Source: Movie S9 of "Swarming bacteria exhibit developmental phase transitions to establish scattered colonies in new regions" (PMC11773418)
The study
The authors grow Capnocytophaga ochracea, which glides using the type 9 secretion system, on agar under anaerobic conditions at 37°C. They film swarms through a stereoscope and measure local motion by particle image velocimetry (PIV).

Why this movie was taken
It is a computed velocity heatmap of one replicate swarm of wild-type bacteria, started from a 5 µl spot on 1% Trypticase Soy-yeast extract-hemin agar. Colour reports local speed, not brightness or cell density; no colour bar is shown, but dark blue appears to be slow and red fast. Each block is one PIV grid point (8-pixel spacing), giving the average speed of a local group of cells, smoothed over 10 frames. Single panel; images every 5 min; printed clock 24 to 48 hr, apparently after inoculation. No scale bar. The supplement says the source is Movie S2, but the file order and the clock suggest Movie S3; this is unsure.

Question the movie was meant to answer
How is local speed distributed across the swarm, and does this change over time?

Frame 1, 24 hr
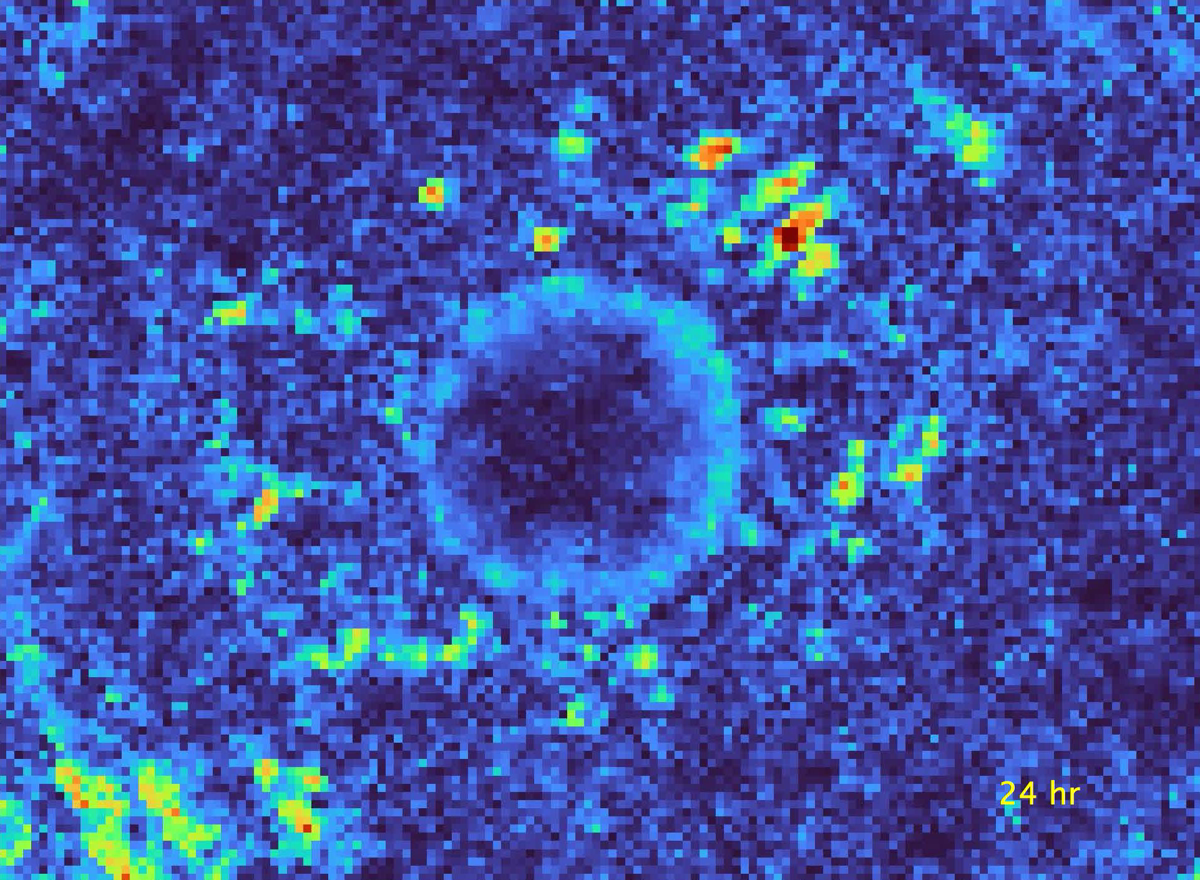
Capnocytophaga ochracea is a rod-shaped oral bacterium without flagella that crawls over surfaces. In its relative Flavobacterium johnsoniae, a proton-driven rotary motor in the type 9 secretion machinery is thought to drive a track carrying the adhesin SprB around the cell; where SprB grips the surface, the cell is pushed forward. C. ochracea mutants without this system do not move (PMC9127263), so it probably glides in a similar way. Packed together on agar, such cells move as a swarm, with growth adding cells and gliding carrying them outward. The experiment asks where in the swarm this motion is concentrated and whether the pattern changes over the next day.

At 24 hr the swarm already has three zones: a still core, a slowly moving ring around it, and small groups of much faster cells outside. In the matching time-lapse of this swarm (Movie S3) the core is the dense central colony and the ring is its outward-creeping edge, a little faster on one flank. The core's surface is richly textured there and hardly changes, so its cells really are nearly still, perhaps through crowding, nutrient depletion or firm attachment. The fast patches near the ring are thin bright fronts moving over the agar in that time-lapse, so the swarm has already left the dense colony. The large patch far from it, near a corner of the view, matches no front and is probably an artefact.

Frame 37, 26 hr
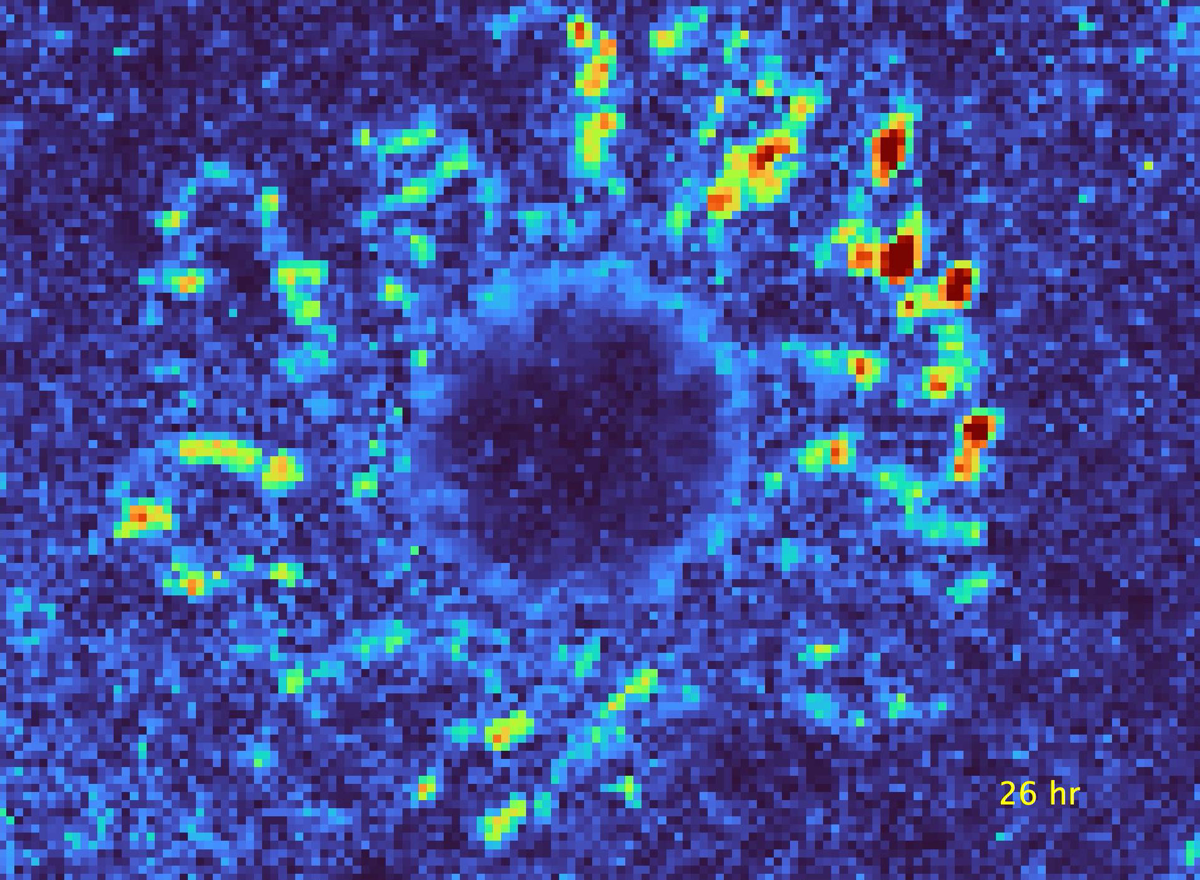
The *C. ochracea* fronts outside the dense colony are advancing over the agar, probably as separate fingers of cells. Patches around most of the colony have lengthened into radial streaks and arcs, and on the fastest flank they have shifted outward into a curved front. Most fast patches that can be followed through these two hours move away from the colony. On the opposite side, an arch encloses slower ground, as expected if a finger's rim moves faster than its interior, though PIV may simply track its sharp edges best. The large distant patch has faded in place instead, which fits an artefact.

Meanwhile the ring has dimmed by about a third and crept slightly outward with the widening core, so the dense colony's edge is slowing while the fronts beyond it speed up. Its cells may be crowding and settling, or leaving to feed the fingers; the map cannot tell. Uneven cell supply or surface wetness could explain why one flank leads, and speed alone cannot distinguish them.

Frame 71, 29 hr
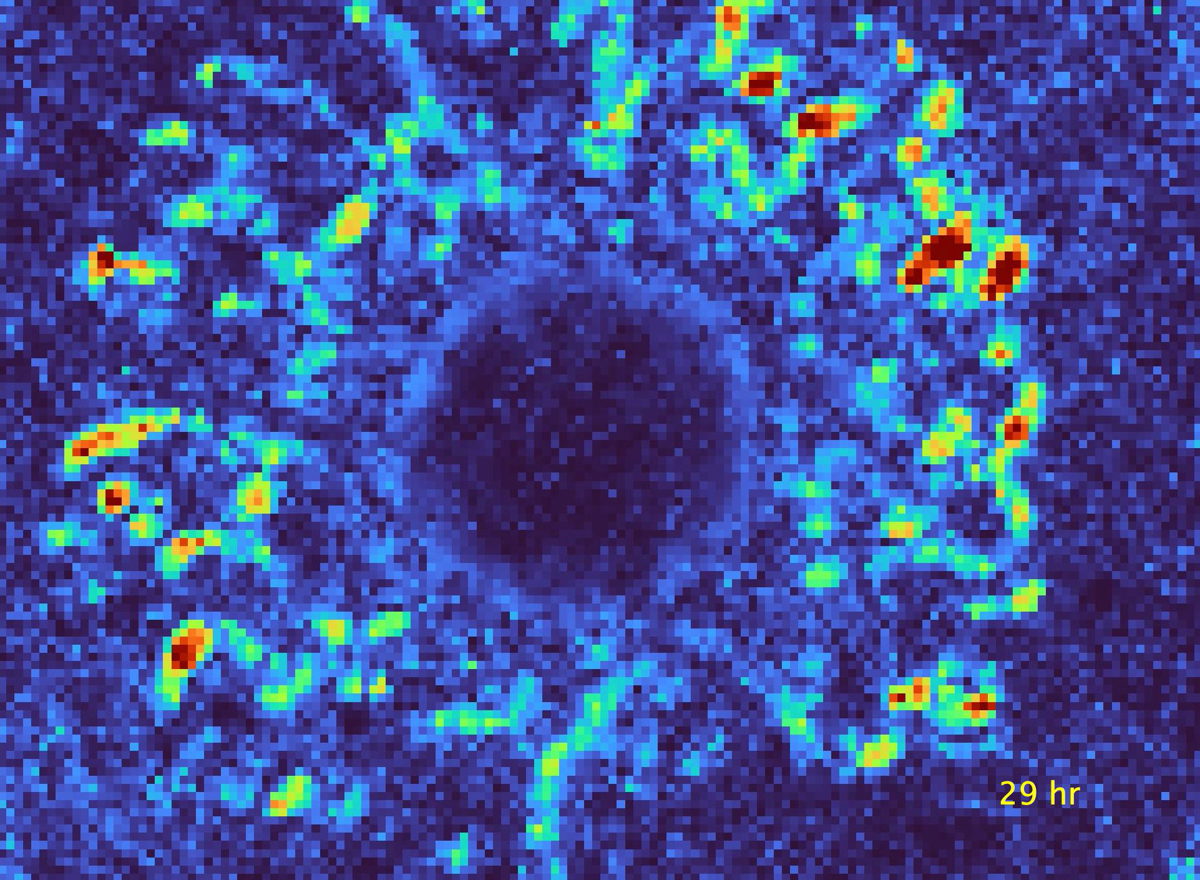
The swarm of *C. ochracea* is now spreading from most of its margin, with the fastest movement concentrated in separate advancing groups of cells. Fast patches on opposite flanks have moved outward along roughly the same bearings, and a new pair, with an arc beside it, has arisen and persisted where motion was weak at 26 hr. Such persistence fits finger tips that keep leading, probably because cells there reach fresh agar and are fed by growth and gliding from behind. The slower flank has also sped up, so part of its earlier lag was probably a later start, although the original leading flank still holds some of the fastest patches.

Moderate patches now also lie between the ring and the front, so cells there are probably still streaming or filling gaps, though shifting finger edges could give the same signal. The ring has faded further and the slow core has widened slightly, continuing the trend toward a quiet interior.

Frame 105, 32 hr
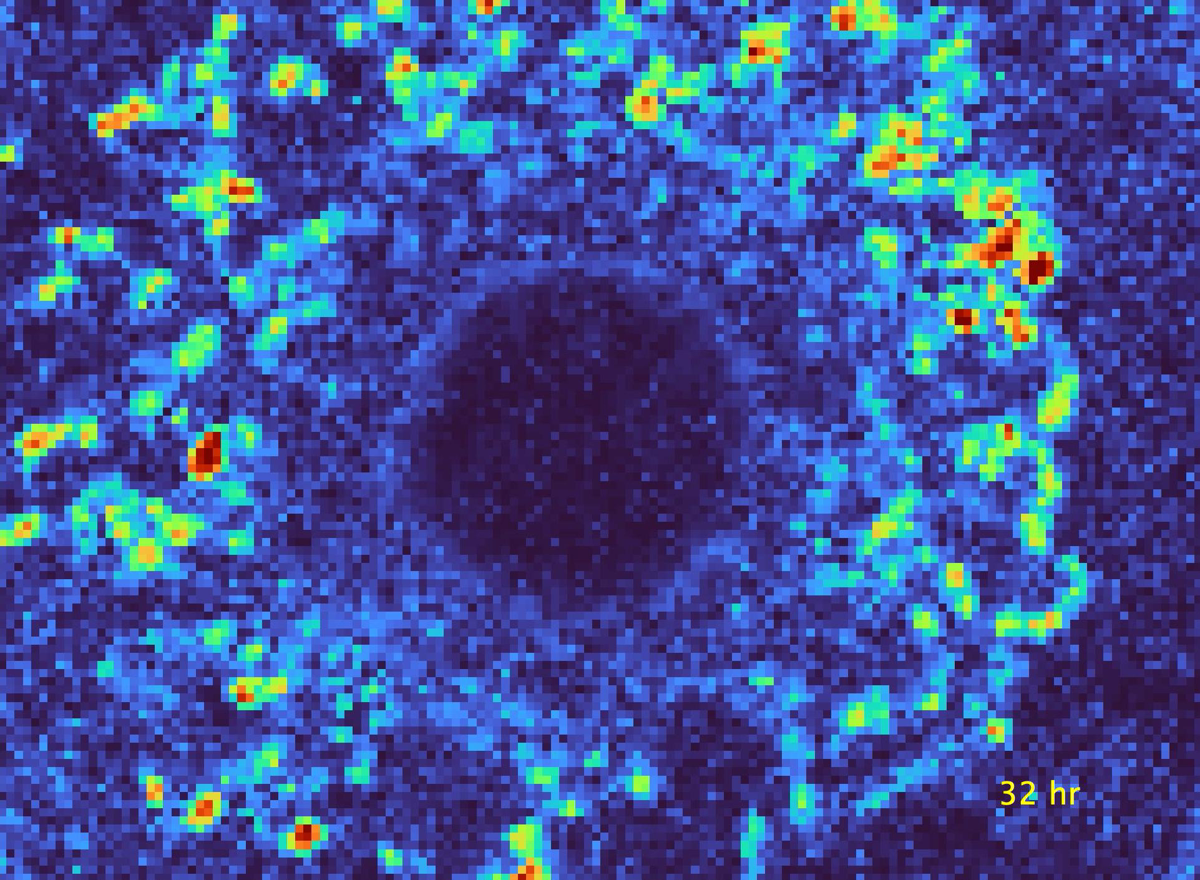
The *C. ochracea* swarm keeps expanding as a moving band: the active zone travels outward and leaves slower cells behind it. Outermost patches on opposite flanks have advanced only modestly in three hours, while the inner limit of fast patches has also retreated from the core. Cells left behind probably slow as they crowd or deplete local nutrients, while those near fresh agar keep gliding.

On the leading flank, patches have linked into a scalloped front, perhaps because neighbouring fingers broaden and meet. Nearby, a loop of motion around slower ground opened as its outer limb advanced, leaving a hooked tip. That slow ground could be settled cells or bare agar between fingers. The fastest patches are fewer, although one has appeared behind the opposite front, so rapid motion is not confined to tips.

The ring has nearly faded after creeping outward by about a fifth of its radius since 24 hr, with the slow core widening inside it. It therefore marks the slowly expanding edge of the dense central colony, which is now coming to rest, rather than the swarm's travelling front.

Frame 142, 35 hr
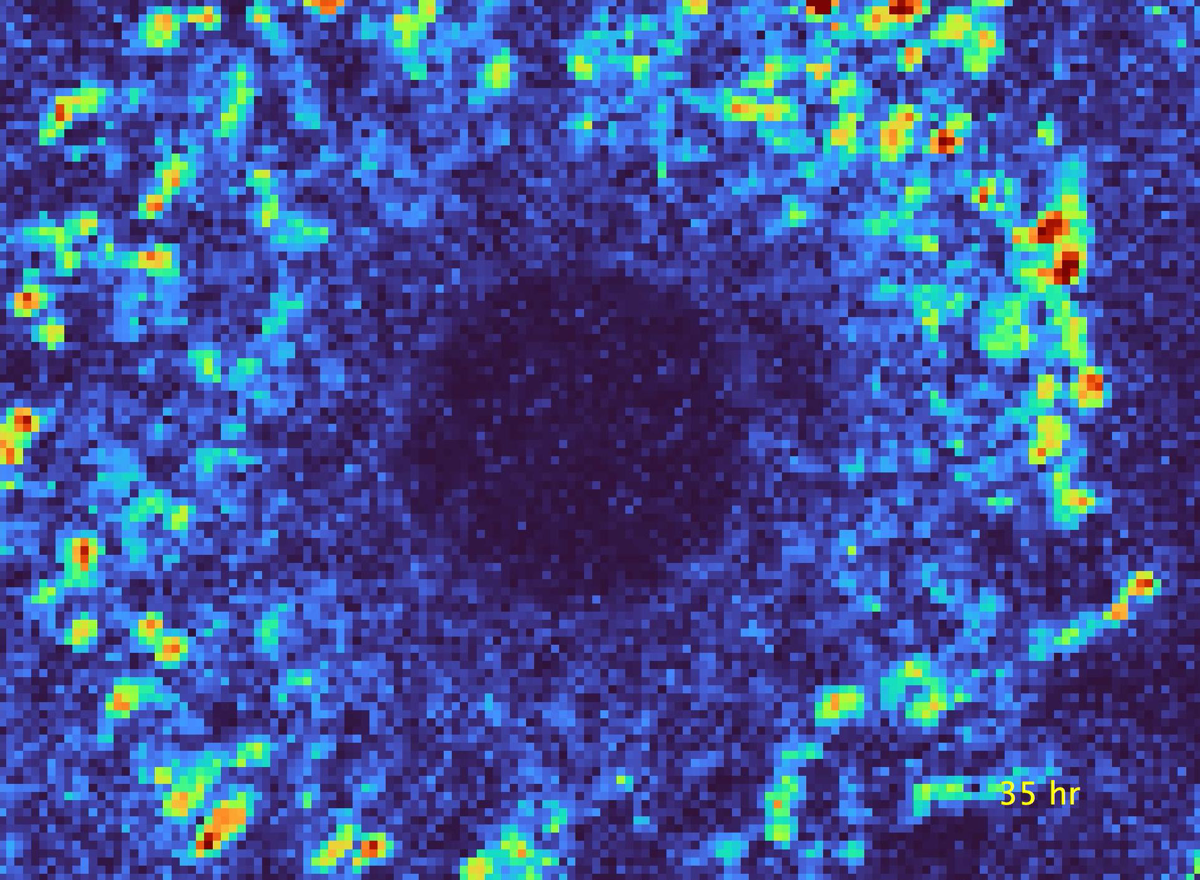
The *C. ochracea* swarm is still moving outward at its edge while the cells behind it quieten, but advance is uneven. On the leading flank, the fastest cluster has persisted and crept outward, so its cells probably keep a steady supply of followers and fresh agar. The hooked tip has straightened into a long, narrow streak and pushed further than this front. It briefly joined the patches behind it, then its rear link faded, leaving fast motion mainly at the far end. This could be a thin raft of cells pulling ahead, or one moving side of a broader finger, since it borders very slow ground that is probably bare agar.

Behind it, motion has curled into a small loop around a slower centre. Cells may be circling there, but a speed map lacks direction.

On the opposite flank, strong inner patches have faded while activity persists farther out. The ring is almost gone, and slow ground now spills past it toward the leading flank, suggesting that cells beyond the inoculum are settling too.

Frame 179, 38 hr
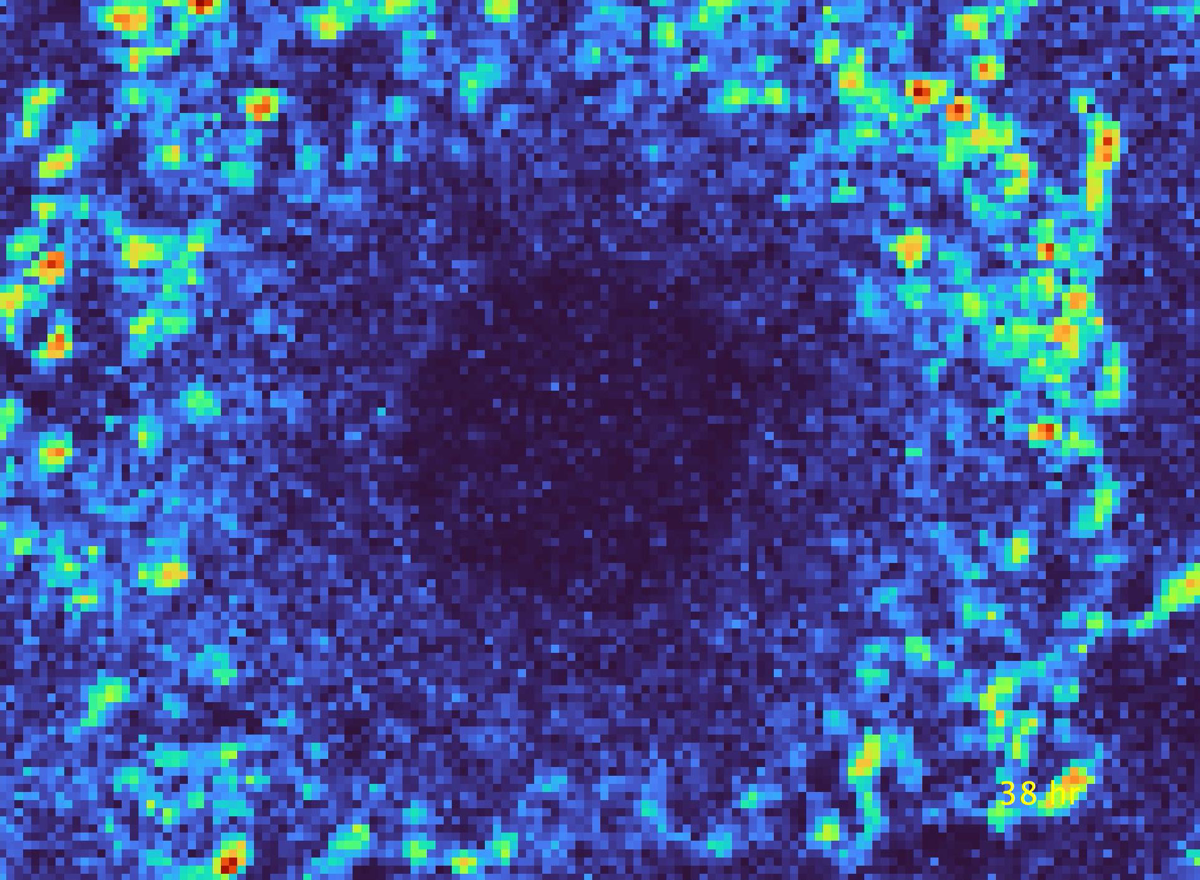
The leading flank of the *C. ochracea* swarm is now widening sideways as well as outward. The cells at the tip of the long streak have kept gliding out, reaching the edge of the view, and beside them a second finger has gained a fast, persistent tip. Between the two, the small loop broke up into shifting patches that spread outward, so its cells were probably filling in ground between fingers rather than circling in a stable vortex.

The main front has crept only slightly outward and lost its highest speeds, while a narrow fast tip has extended along the margin. Followers there may be fanning out over fresh agar, or food and surface moisture may be falling; speed alone cannot say.

Around the core, neighbouring cells have slowed until its border is blurred, and the moderate motion starts farther out on most sides. Cells behind the fronts really are settling: in the matching time-lapse (Movie S3), compact bright clumps cover about half as much ground again as at 35 hr and mostly stay where they were. The clumps are probably dense, growing groups of cells, though what stops them moving is not shown.

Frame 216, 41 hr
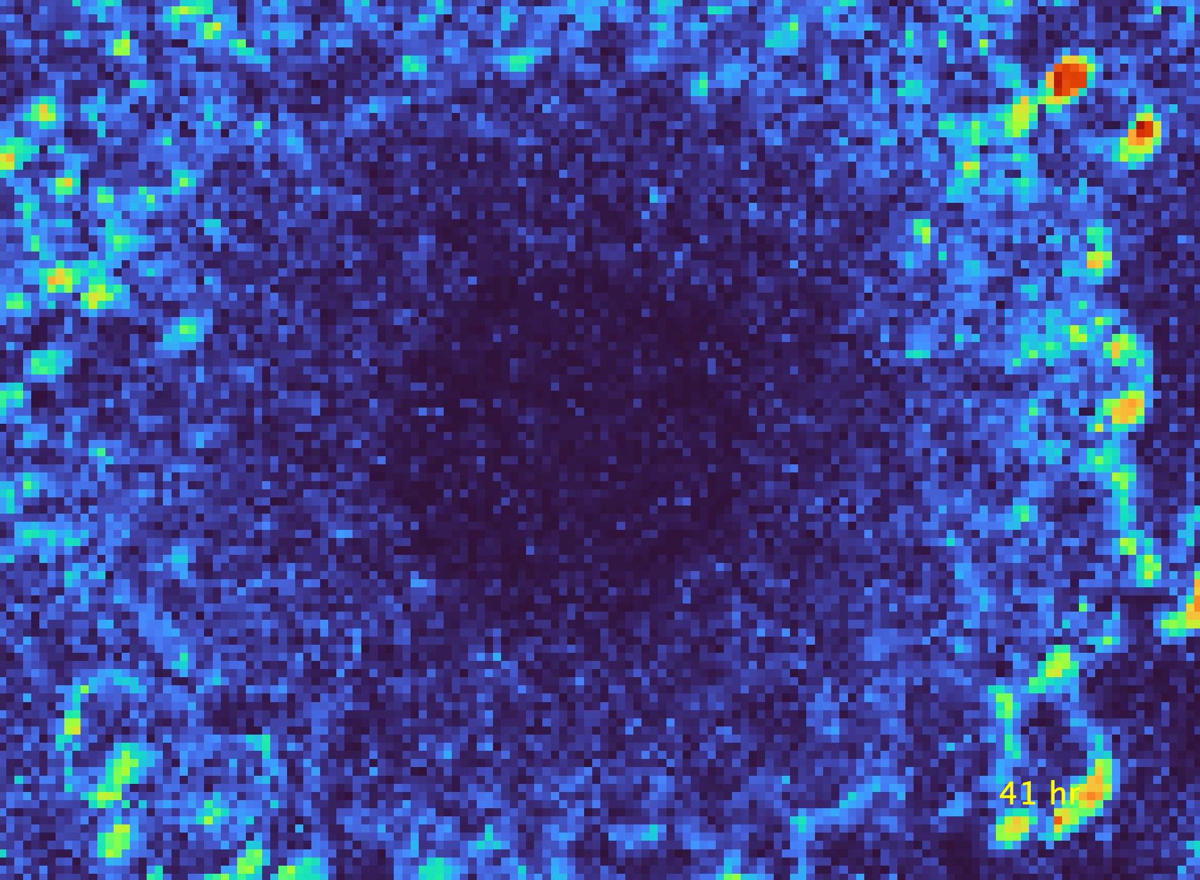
Movement in the *C. ochracea* swarm is contracting to a thin moving rim, while the cells behind it settle. On the leading flank, the broad band of moderate motion has thinned to a narrow line slightly farther out. Its lower end has grown along the margin toward the long streak, narrowing the gap between them, so these groups may be about to merge. The streak stays fast only at its tip at the edge of view.

The narrow tip noted at 38 hr gained a second, very fast spot, and the two have since moved apart while the trail between them and the main front faded. In the matching time-lapse (Movie S3) a small loop opens at this tip and widens into a closed outline, and the two spots are its fastest opposite sides. In the relative *C. gingivalis*, new circles of cells arise from the edge of an older circular swarm (PMC10434198); a similar process may be at work here.

The second finger now also has a fast curved rim around slow ground. Because such outlines widen from within, their interiors have probably already been crossed by cells that then slowed. A neighbouring finger has stalled. The opposite flank has slowed widely, but some of its fastest cells may simply have left the view.

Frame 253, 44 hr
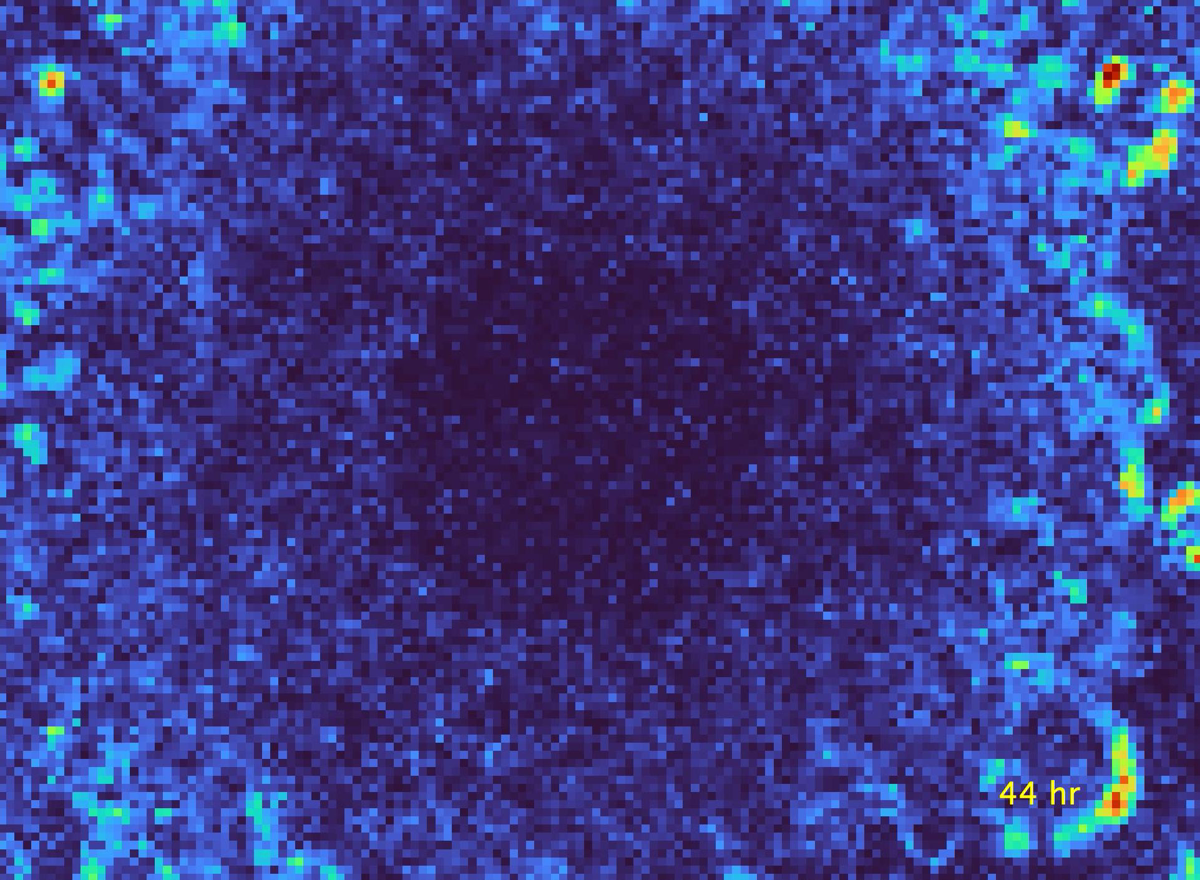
The leading flank of the *C. ochracea* swarm now advances mainly at the curved outer rims of its fingers, while motion along their inner sides and bases dies away. The second finger shows this best: its outer rim stays fast and creeps outward, while its inner side and basal patch fade. That strengthens the case for cells gliding at the edge and settling behind it.

The loop that opened at the narrow tip has kept widening. Its outer side spread into a crescent, moved out and broke into separate fast spots, while its inner side drifted toward the colony and faded. From about 42.5 hr a new spot appeared inside the crescent, near one of its ends, and became the fastest here. The matching time-lapse (Movie S3) shows a second loop opening there from the first one's rim, so one moving edge can seed another.

The narrow line from the main front reached the long streak's base by about 42 hr and then faded. Two very fast spots appeared near that junction, probably the sides of another small loop, while diffuse motion filled the rest of the gap as the groups perhaps mingled.

The opposite flank keeps slowing and the arch around its finger has dissolved. With the upper and lower sides quieter too, declining nutrients or moisture may contribute, although faster cells may have left the view.

